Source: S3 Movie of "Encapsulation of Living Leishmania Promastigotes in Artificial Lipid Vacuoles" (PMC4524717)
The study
The authors enclose Leishmania amazonensis promastigotes (the elongated form with a flagellum) in giant artificial liposomes, as a model of the parasitophorous vacuole in which the parasite lives inside macrophages. Droplets of parasite suspension in oil sink through a lipid-coated oil/glucose-solution interface to become liposomes, which are kept in glucose solution at chosen temperatures and internal pH. The authors then check the condition of the parasites over time.

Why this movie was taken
It is a late time point of the 24°C series. It shows one liposome containing 2 parasites in RPMI-dextran, a viscous, density-matched medium, at pH 6.5, 96 h after encapsulation. Single panel, greyscale transmitted light (bright field or phase contrast; which one is not stated), no fluorescent marker. The lipid mixture is not stated for this movie. No clock or scale bar; frame interval not given. Liposomes in the study were mainly about 21-50 µm across.

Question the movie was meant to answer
What is the condition of the enclosed parasites after 96 h at this pH and temperature, judged by whether or not their bodies and flagella move?

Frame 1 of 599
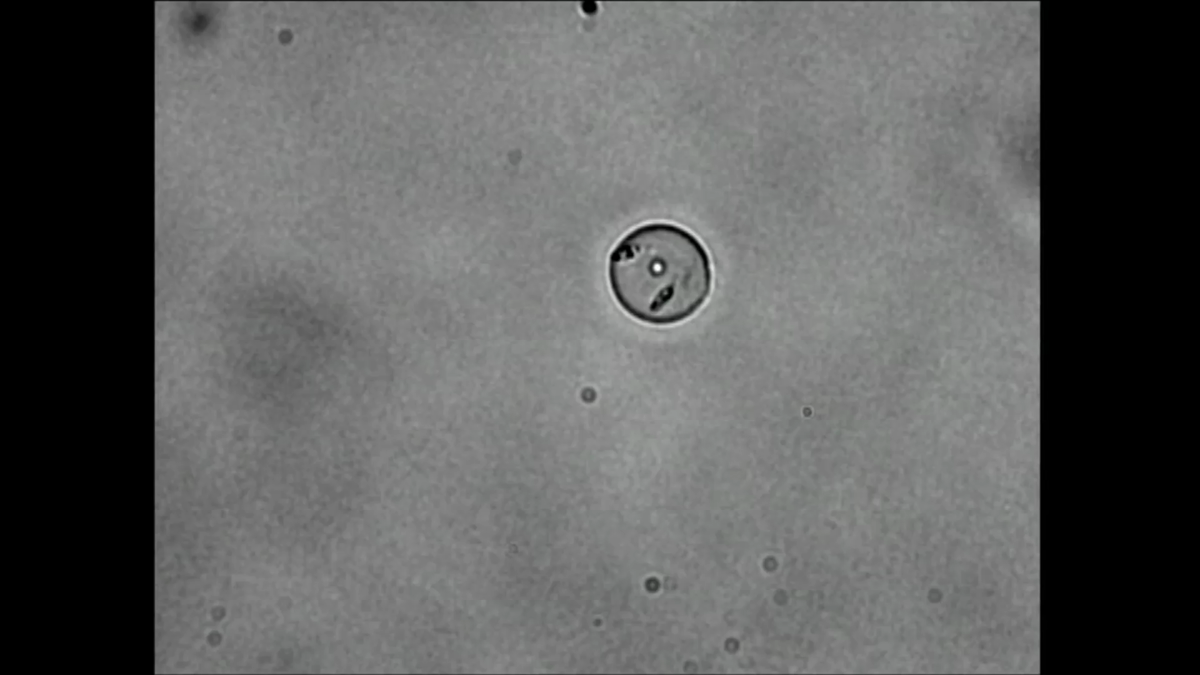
Two Leishmania amazonensis promastigotes have spent 96 h sealed in a giant liposome, whose lipid membrane stands in for the wall of the macrophage's parasitophorous vacuole but supplies no host cell, no lysosomal enzymes and no new nutrients. A promastigote normally swims by bending a single anterior flagellum: dynein motors, fuelled by ATP, slide the microtubule doublets of its axoneme, and the beat pulls the body along. Movement is therefore a readout of whether the parasite still makes ATP after four days on a fixed ration of RPMI at pH 6.5 and 24°C, a mild temperature that in culture favours the promastigote form.

The membrane is still sealed and smooth, as its round, unbroken outline shows. One parasite lies free in the lumen and keeps a slender, spindle-shaped body with dark, granular contents, so it has not rounded up as amastigotes or many dying cells do. The dark, clumpy mass against the membrane is probably the second parasite, seen at an angle or perhaps degraded. The refractile sphere near the centre is probably an oil droplet or small vesicle left from encapsulation. No flagellum can be traced with confidence, and a single frame cannot separate a living cell from an intact dead one; the coming frames must show whether either body bends or beats.

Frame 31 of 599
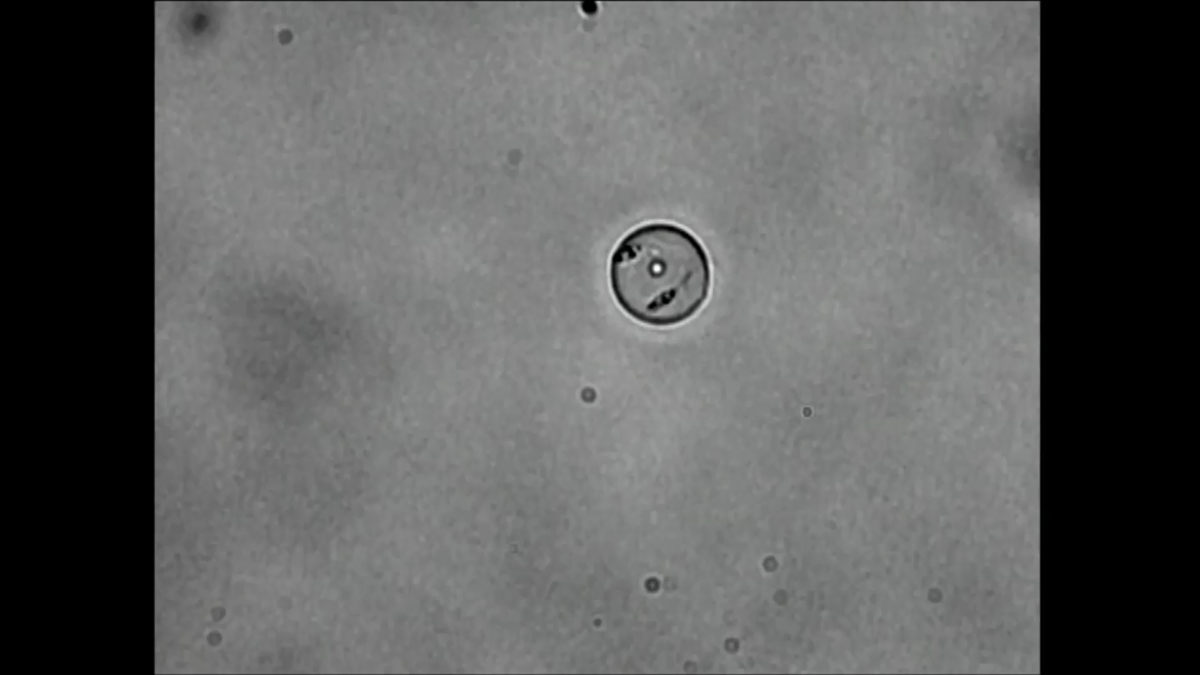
The free promastigote is probably alive and driving its flagellum, because its body swings round while its surroundings stay almost still. The spindle turns about 14° toward a shallower angle in some 20 frames, always in the same direction, and then holds still for the rest of the interval, keeping its slender shape. Flow inside the liposome should also have carried the central sphere along, but that barely moves. Random thermal turning of a body this long should usually be several times smaller over so few frames, judging by how little the sphere wanders, though one swing cannot rule it out.

A thin process now runs from one tip toward the membrane, roughly in line with the body. It is probably the anterior flagellum, seen in frame 1 only as a faint streak near the wall, and its shift suggests bending or a tilt into focus. A beating axoneme would imply that ATP is still being made at 96 h, but no wave can be followed yet. The parasite mass at the opposite wall shifts only slightly, so its condition stays open.

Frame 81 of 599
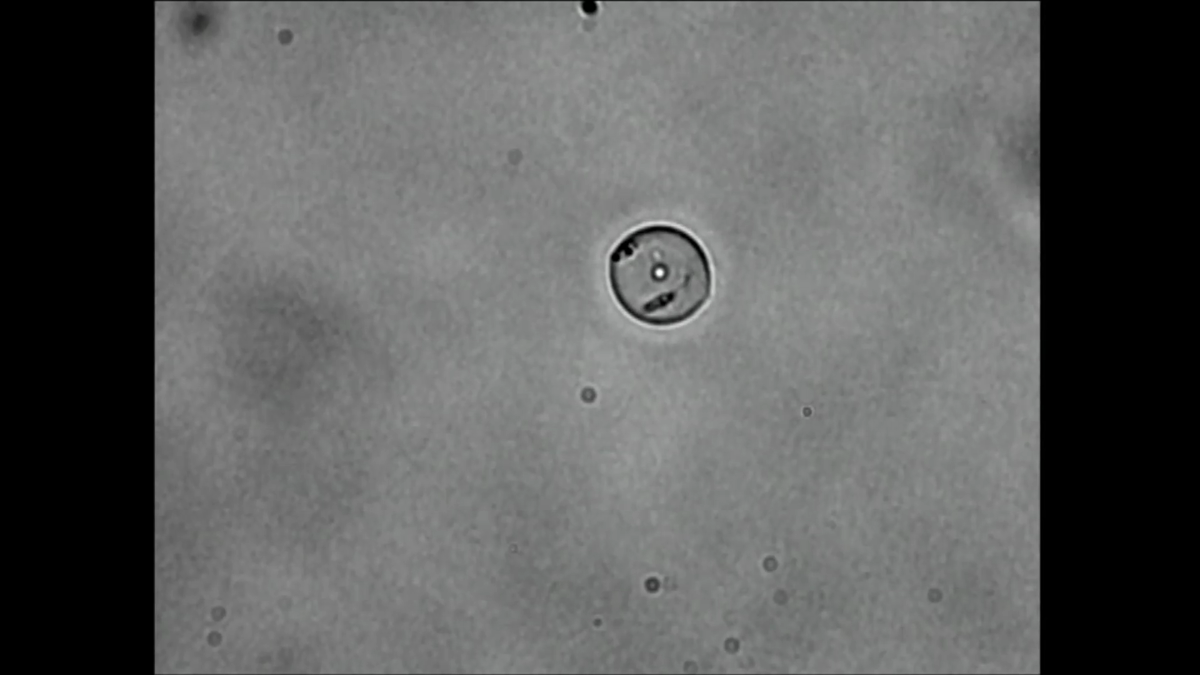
The liposome and its contents now shift together, so part of the free promastigote's turn may be passive. Its spindle settles to a slightly shallower angle while the central sphere drifts a little toward it, and the mass at the opposite wall changes from a clump into a row of dark granules hugging the membrane. The membrane has also lost some roundness, with flatter stretches beside that mass and near the free parasite's flagellar side. A slow roll of the vesicle could bring such flat patches into profile and reorient everything inside; parasites pressing on a slack membrane could also flatten it. This weakens my earlier argument that a still sphere meant an actively turning parasite.

The probable flagellum no longer lies in line with the body but angles away from it, fainter near its base. That may be a real bend, but the change is gradual and no wave travels along it, so a tilt out of focus would look similar. ATP-driven beating at 96 h remains unproven for both parasites.

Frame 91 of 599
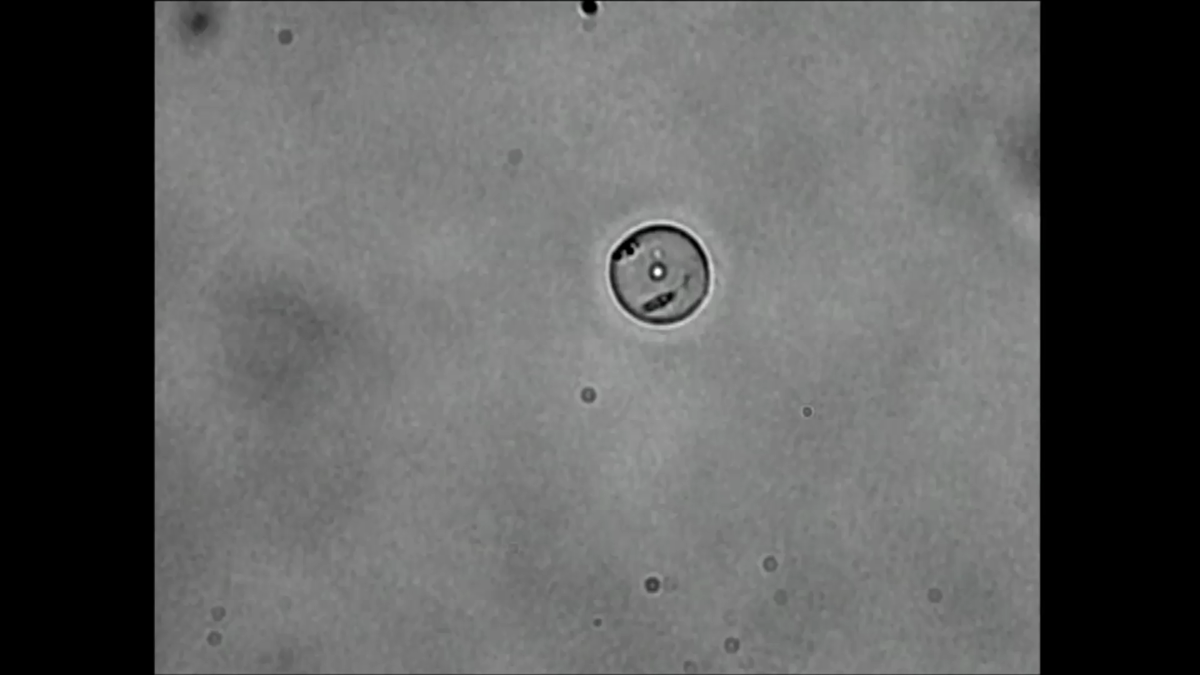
The membrane rounds out again beside the free promastigote's flagellar side: the flat stretch and its corner shrink step by step until the outline there is almost a smooth arc, while the flat patch by the clumped parasite stays. The flat stretch was therefore not a fixed feature of the outline. A continuing slow roll could carry a flat or attached patch out of profile, or a locally slack bilayer could be relaxing under tension. The gradual change gives no sign of a beating flagellum striking the wall.

The free parasite hardly takes part: its spindle keeps its place and angle, and the probable flagellum stays bent away from it with no travelling wave. The central sphere creeps slightly toward the clump's side, so something slow, perhaps weak flow or diffusion, still moves the contents. The earlier turning has paused, which adds no support for active swimming, although a live parasite can also rest. The clumped parasite shows no movement of its own.

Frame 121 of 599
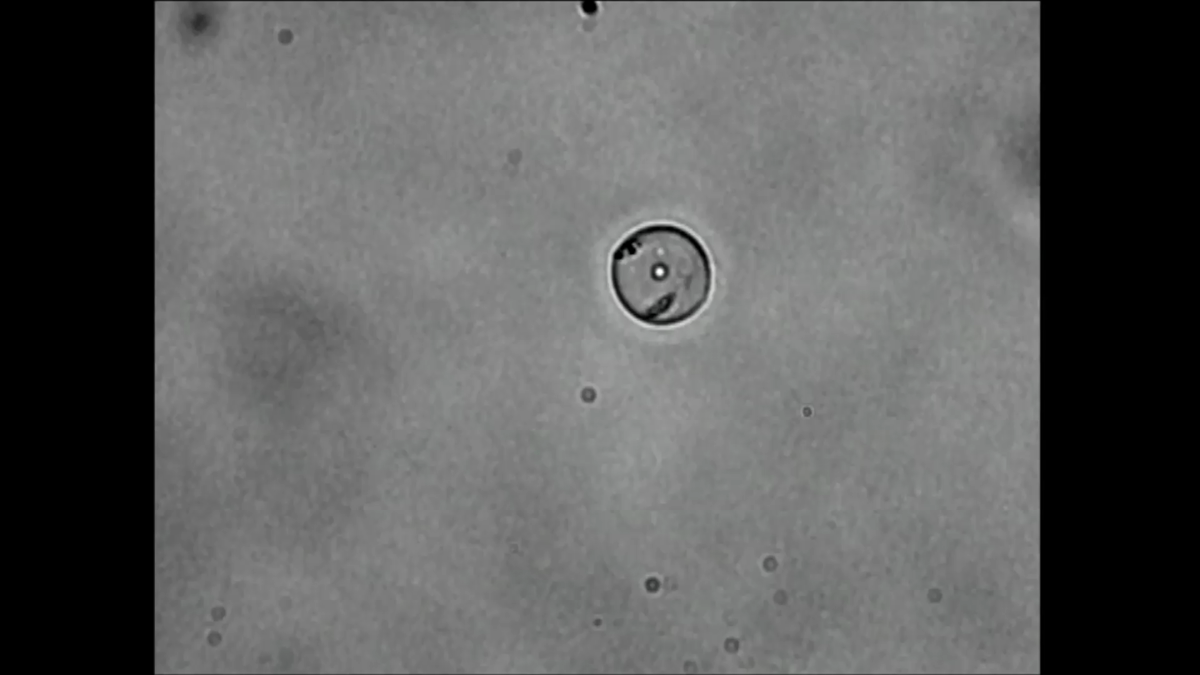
The free promastigote swings back the way it came: its spindle, which had earlier settled to a shallow angle, now steepens again, and the tip away from the probable flagellum reaches the membrane. The body sinks toward the wall first, and most of the tilt comes late in the interval. The central sphere and the clumped parasite almost hold their places relative to the membrane, so a roll of the whole vesicle explains this turn poorly, and the weight I gave that idea should be reduced for the free parasite.

A weakly beating flagellum could pivot the body in this way, but so could thermal wobble or local flow, since a reversal of direction is also what random turning gives. The probable flagellum becomes fainter and more diffuse, through defocus or blurred motion, and still shows no travelling wave. The spindle keeps its slender form, so the cell looks intact, but ATP-driven motility is suggested rather than shown. The clumped parasite remains still.

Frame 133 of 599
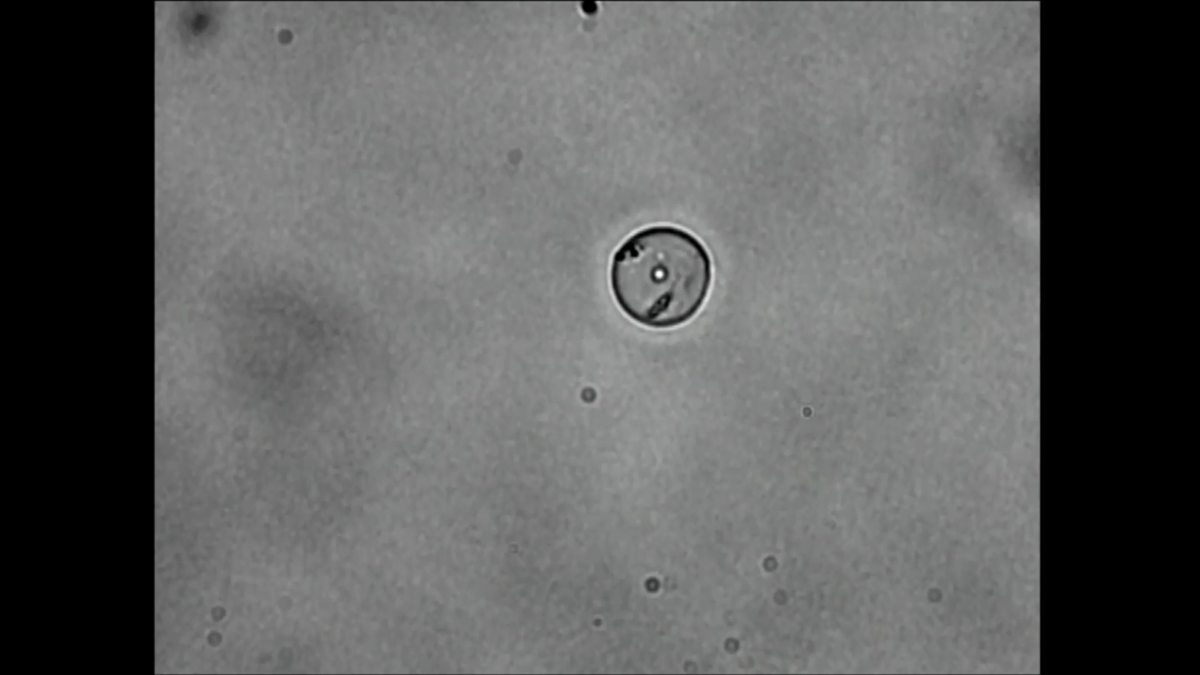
The free promastigote keeps pivoting in the same direction, and the case that its flagellum drives this grows a little stronger. Its spindle steepens step by step and its inner tip moves toward the central sphere, while the other end stays near the membrane. A thin line now leaves the inner tip and seems to bend toward the darker streak near the wall. This is probably one flagellum changing its curvature, although a tilt through focus could also reveal it, and no complete beat can be followed.

Late in the interval the membrane on the flagellar side flattens again, with a distinct corner. Because this shape has gone and come back, a slow one-way roll explains it less well than I suggested earlier. A slack bilayer repeatedly pushed by the flagellum is possible, but no contact is resolved, and a rocking vesicle would also fit. The whole liposome drifts slightly, by well under a tenth of its radius, carrying the sphere and clumped parasite with it. That parasite still shows no independent movement.

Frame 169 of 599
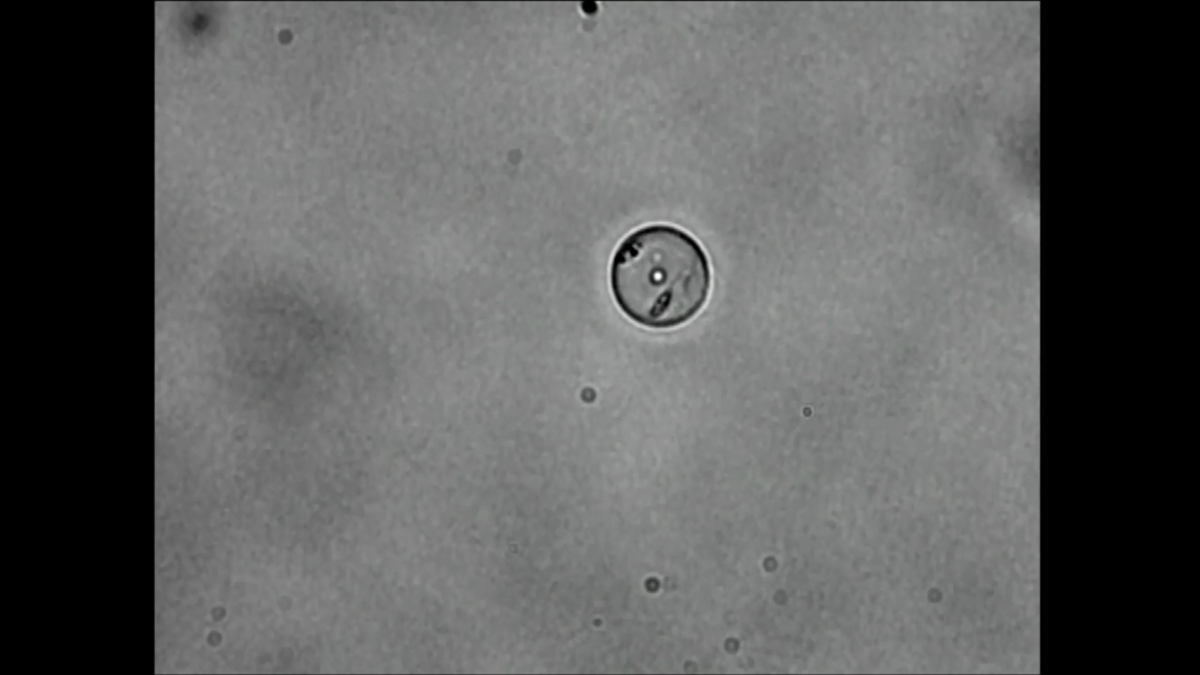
The free promastigote turns slightly steeper and its wall-side end draws away from the membrane, so it is not stuck there. The movement is small and mostly early, after which the spindle nearly holds its angle. The thin line from its inner tip still heads toward the dark streak near the wall, which now looks like a shallow hook. This fits one flagellum with a curved outer part, but with no travelling wave, beating is still unproven.

The membrane's corner on the flagellar side does not simply fade: flattening appears lower along that side mid-interval, then the outline rounds out. A shape that shifts this way suggests a slack, deformable bilayer, perhaps pushed by the flagellum, though thermal undulation or rocking of the vesicle remains possible. The flat patch beside the clumped parasite also becomes rounder, so it is less fixed than I implied.

The central sphere drifts slightly toward the free parasite, probably by weak flow or diffusion. The clumped parasite's granules shift a little along the wall, without clear self-driven movement.

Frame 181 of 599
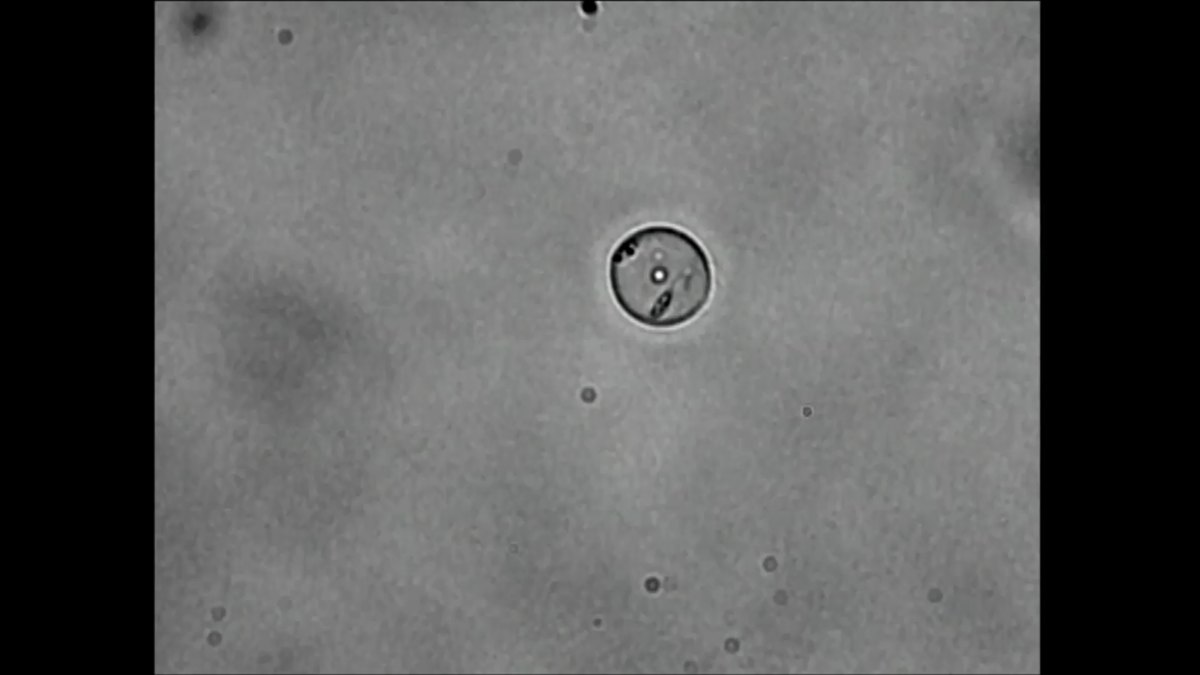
The free promastigote's flagellum probably changes shape while its body stays parked. The spindle keeps its angle and place, but the thin line from its inner tip becomes easier to follow as an arch, and the outer hook turns into a short, forked-looking streak. A change confined to the flagellum fits axonemal bending better than passive turning of the whole cell. It is gradual, however, and part of the flagellum may simply be coming into focus, so ATP-driven beating is still not shown.

The clumped parasite swings from a mass projecting into the lumen back to a row of granules against the membrane, while the wall beside it flattens again and forms a corner. The wall on the flagellar side, across the liposome, bulges into a corner at nearly the same time, as the two sides also did near frame 81. A slack vesicle changing shape as a whole, probably by thermal undulation or a small roll, explains such paired corners better than the clumped parasite pushing at one spot. This is that parasite's clearest movement so far, but it could be entirely passive.

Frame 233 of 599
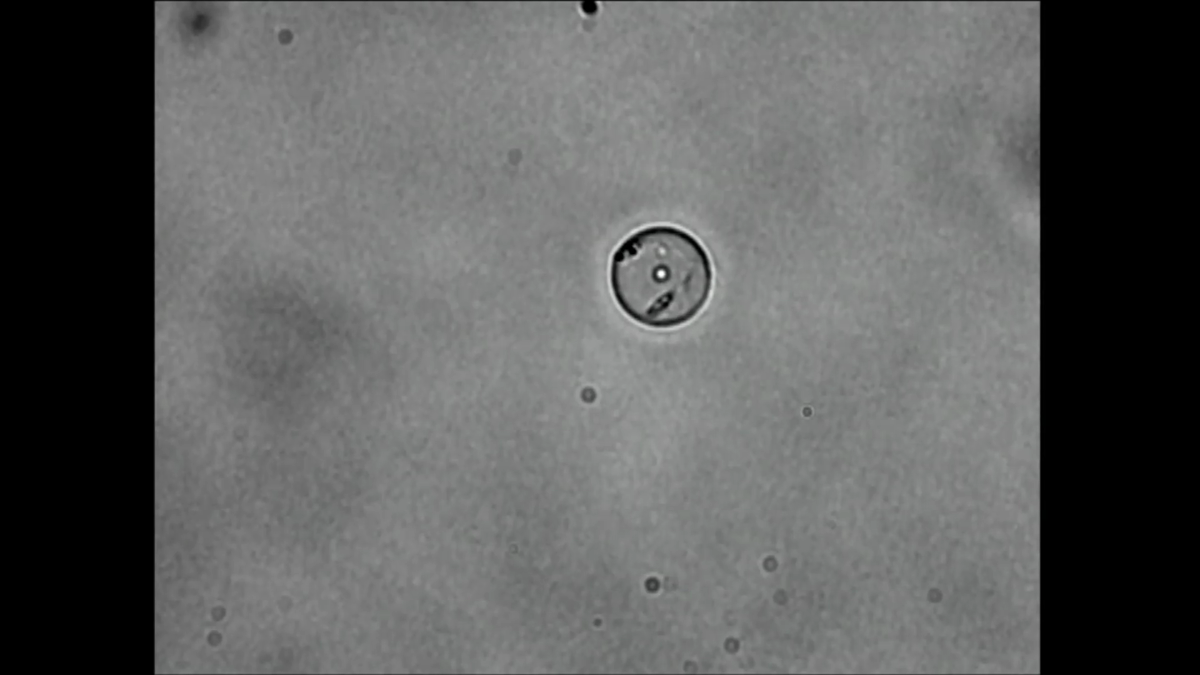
The free promastigote reverses again: its spindle tilts step by step to a shallower angle, its inner tip swinging toward the flagellar side while the body stays near the membrane. Over the same interval the forked-looking streak becomes a single slanted one, and the arch between it and the cell grows hard to trace. Body and flagellum thus change together, which a flagellum pushing against viscous medium would produce, but so would a passive cell turning and carrying its flagellum through focus. Repeated slow reversals without net travel look more like weak rocking or thermal wobble than normal swimming, and still show no ATP-driven wave.

The central sphere nearly keeps its place relative to the membrane, whereas a smaller, faint sphere beyond it drifts farther away and sharpens. Loose particles therefore also move, probably by diffusion or weak flow, a reason for caution in crediting the parasite's motor. The clumped parasite stays against its flat stretch of membrane without clear movement of its own.

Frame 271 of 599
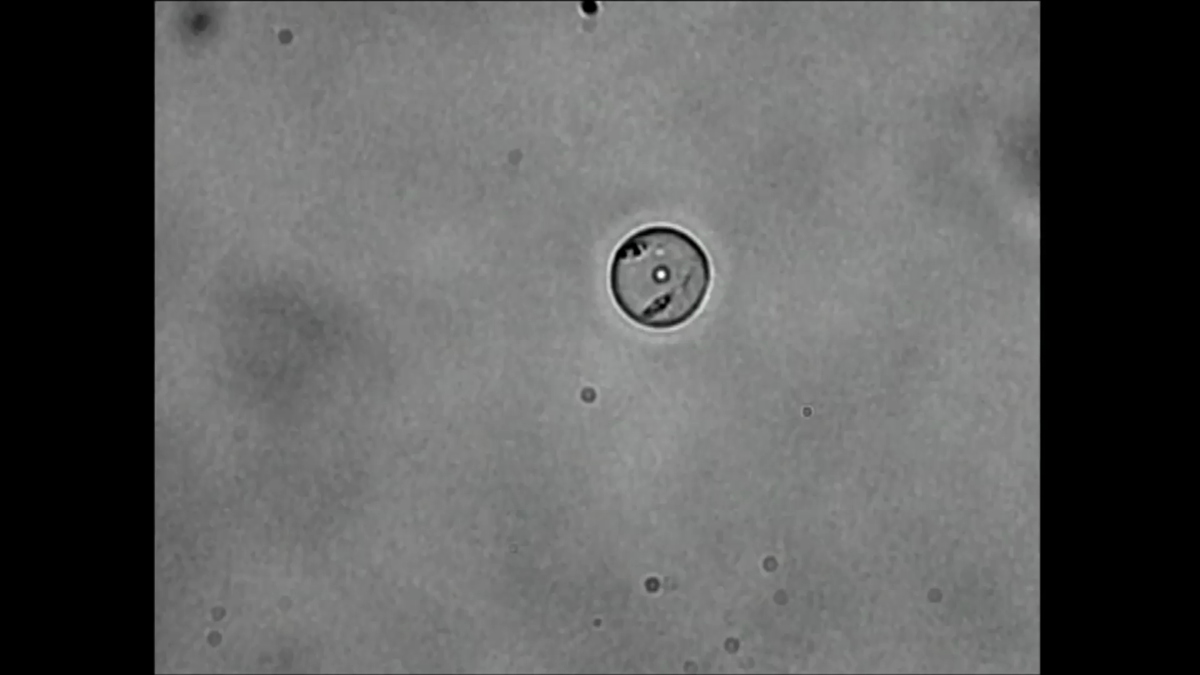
The free promastigote and the clumped parasite now turn the same way, which suggests that a small rotation of the liposome or its fluid carries both. The free spindle slides slightly along the membrane and lies a little shallower. The clump shifts along the wall in the same rotational sense and its granules project more into the lumen. The smaller sphere does not follow this rotation, so it is not a simple rigid turn of everything; material touching the bilayer may move while particles in the lumen lag behind. My reduction of the roll's role near frame 121 should therefore not be extended to this turn.

The corner in the membrane beside the clump, present in most earlier frames, disappears within a few frames late in the interval, just as the free cell slides. A roll that carries an attached patch out of profile would explain both; a clump letting go of the bilayer at one end is also possible.

The probable flagellum changes from a compact streak to a thinner, longer line with a faint fork. This could be bending or a shift through focus; no wave travels along it. The free cell keeps its slender form, so it looks structurally intact, but neither parasite yet shows clear ATP-driven movement.

